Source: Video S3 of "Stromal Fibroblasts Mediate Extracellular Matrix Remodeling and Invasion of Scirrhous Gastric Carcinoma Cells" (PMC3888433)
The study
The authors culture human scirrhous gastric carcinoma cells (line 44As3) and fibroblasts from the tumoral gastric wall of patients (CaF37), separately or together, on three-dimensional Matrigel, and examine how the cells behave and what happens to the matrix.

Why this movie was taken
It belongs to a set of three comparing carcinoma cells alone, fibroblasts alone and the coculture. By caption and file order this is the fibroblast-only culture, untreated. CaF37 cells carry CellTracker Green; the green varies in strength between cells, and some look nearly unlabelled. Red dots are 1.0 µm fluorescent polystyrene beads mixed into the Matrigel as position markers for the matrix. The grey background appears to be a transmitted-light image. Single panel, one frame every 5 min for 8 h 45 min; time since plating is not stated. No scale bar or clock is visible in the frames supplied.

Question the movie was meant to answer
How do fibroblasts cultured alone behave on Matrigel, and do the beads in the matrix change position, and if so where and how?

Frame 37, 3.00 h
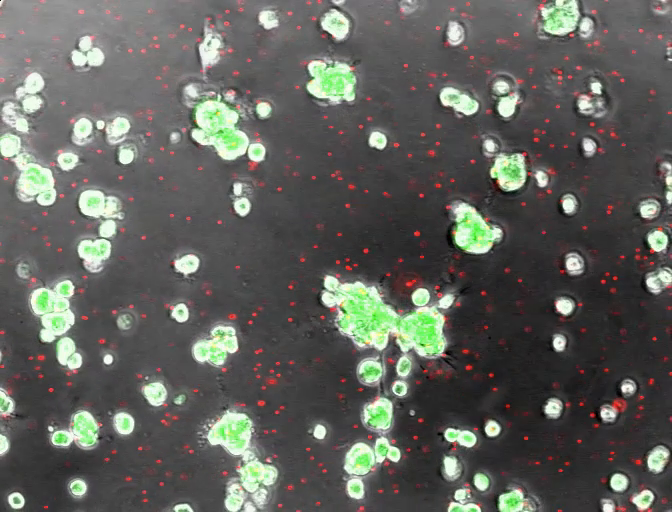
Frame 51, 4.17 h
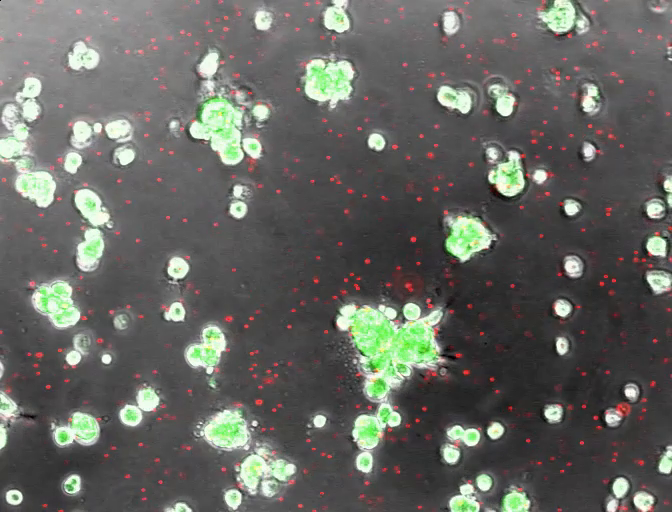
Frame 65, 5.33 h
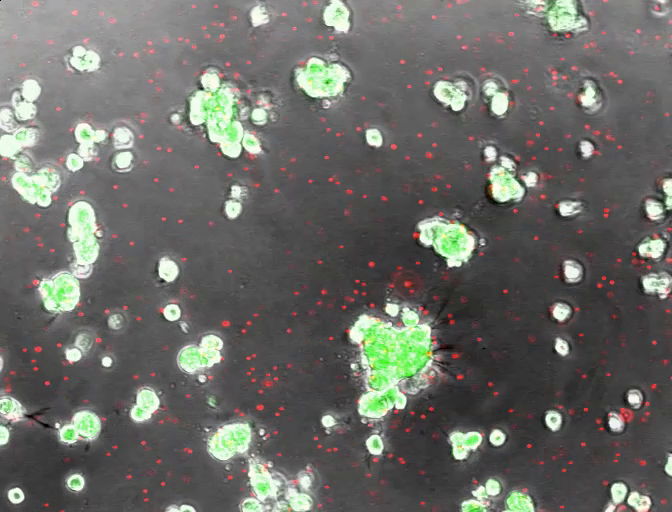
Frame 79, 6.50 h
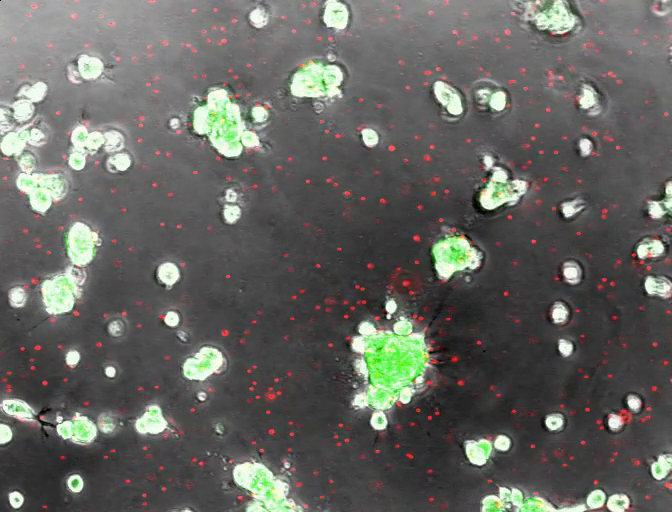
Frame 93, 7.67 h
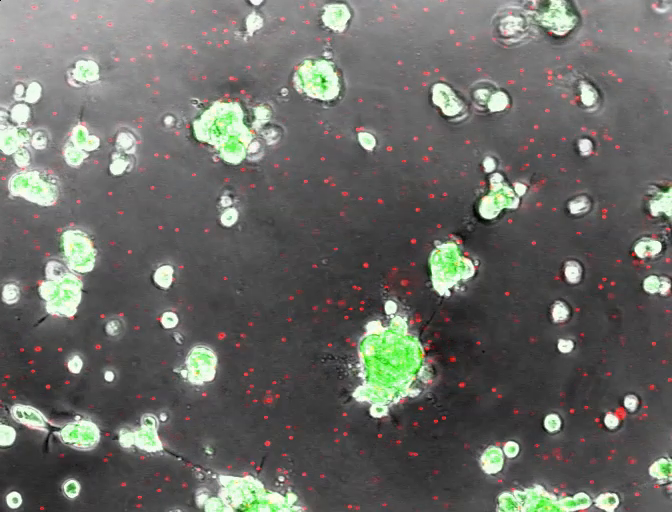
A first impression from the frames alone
Trail of small refractile bodies left where the aggregate margin withdrew. Small round bodies without visible tracer appear beside the left margin from about 3 h. They become more numerous and by 7.5-8.75 h form a short trail pointing away from the mass. Similar bodies lie in the gap between the mass and the lone cell above it. The notes do not mention them. They sit on the side where the left arm drew in, while the long dark spikes are mainly on the opposite side, so the mass looks polarised into a spiked side and a shedding side. In other migrating cells, retraction fibres can leave membrane remnants, including migrasomes. Here the bodies could be such remnants, shed blebs, apoptotic fragments or wrinkled gel. If they are cell remnants, fibroblast aggregates would leave membrane on the matrix as they compact.

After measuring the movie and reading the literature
Restless small bodies beside a fibroblast clump
Tiny round bodies beside one fibroblast clump are real, but they keep rearranging and the late trail lengthened while the clump's edge stayed still, so they look less like debris left behind by a withdrawing edge than like active blebs, which no marker tested.

When fibroblasts clump on soft gel, material left behind would record where the cells had been. The first reader saw small refractile bodies left of the central mass and suggested such residue, perhaps migrasomes. No marker, fibroblast-only repeat or usable inhibitor movie exists here, so what the bodies are made of cannot be tested.

The bodies are real: round, grey and without green tracer or red bead signal. They appear near frames 35-39. From frame 51 the left sector is the densest in 11 of 12 sampled frames, but bodies occur on every side, and the bias is weak earlier.

Three tests bear on residue. First, were the bodies on gel once covered by cells? Following the gel back with the beads, 0 of 6 at frame 39 had been covered, 6 of 29 at frame 54, 1 of 24 at frame 102 and 0 of 21 at frame 106, against 35, 15, 24 and 30% of left-sector control points. Frame 54 goes against my reading, since those bodies were covered as often as control. The tracking error grows from 3 to about 10 pixels, and many later bodies passed within that distance of a cell. Only frame 39 is fairly clear, on six bodies.

Second, did the margin retreat as the trail grew? Between frames 75 and 106 the margin stayed 22 pixels from a gel marker. The automatic outermost-body distance rose from 7 to 23 pixels, but a dim bead contaminates it. By eye the leading body still moves about 24 pixels outward past a nearly still bead.

Third, are the bodies fixed? Only 16-36% can be matched one frame later, against 68-77% for beads in the same grey channel. Lower contrast explains part of that.

Residue is therefore unsupported for the late trail, and a minority earlier is possible. I favour blebs on thin protrusions, about 50%. At 2 of 5 body sites, bodies precede a dark strand along the same line. At 3 of 5 they do not, and right-hand spikes formed without any such bodies. Apoptotic fragments remain the chief rival, about 20%.

The paper states that these fibroblasts on Matrigel are rounded with small membrane protrusions, and Fig. 1B shows small bodies round them. The nearest paper opened, PMC4773234, reports blebs and small bodies on projections of mesenchymal precursors, although Matrigel reduced blebbing there. What is left is a side bias at one mass and two suggestive bridge sites. Interest is low.

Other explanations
1) Apoptotic fragments or beaded apoptopodia (about 20%). For: clustered refractile bodies, some larger and brighter (frames 49-57, 77-106). Against: persists over 5 h and no dying donor cell was identified. No death marker, so not excluded.
2) Loose shed vesicles or debris moving on the gel (about 14%). For: mobility, no stalk. Against: stays a local fan and lengthens outward.
3) Retraction-fibre remnants or migrasomes, the reader's idea (about 10%). For: 6/29 bodies at frame 54 on formerly covered gel, not below control; the left arm did move right in frames 27-53. Against: 0/6 at frame 39, late still margin, low persistence. A minority may be residue.
4) Wrinkled gel (about 4%). Against: discrete round bodies that do not follow beads.
5) Beads or image artefact (about 2%). Against: no red signal and a lasting location. A few dim beads do contaminate the automatic detections.

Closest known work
PMC4773234 (opened by passages) is nearest: mouse mesenchymal precursors bleb while rounded after seeding, then at the leading edge of projections; on collagen and Matrigel they show long projections with small bodies; blebbistatin reduces blebbing. Same: mesenchymal cells, rounded start, small bodies on projections on Matrigel. Differs: dispersed precursors rather than a compacting aggregate, and Matrigel lowered the number of blebbing structures there, which counts somewhat against my reading. Left as new: only the side bias round one fibroblast mass and two sites where bodies precede a strand.
PMC3888433 (opened): small membrane protrusions of CaF37.
Abstract only, not opened: PMC3782453 (filopodia and blebs in invading transformed macrophages); PMC4490561 (beads-on-a-string in apoptotic monocytes); PMC5674152 (migrasomes on retraction fibres at the cell rear).

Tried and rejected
Bodies as beads: rejected by colour, though a few dim beads leak into counts. Deposits on vacated gel: disfavoured at frame 39, undecided over long histories because of tracking error. Late trail made by margin withdrawal: rejected by a still margin. Fixed gel features: disfavoured by low persistence, with contrast as caveat. Strict spiked side against shedding side: weakened, bodies occur in all four sectors. Automatic outermost-body distance: not relied on, dim-bead contamination. ROCK inhibitor comparison S5/S6: not scored, too crowded by eye.

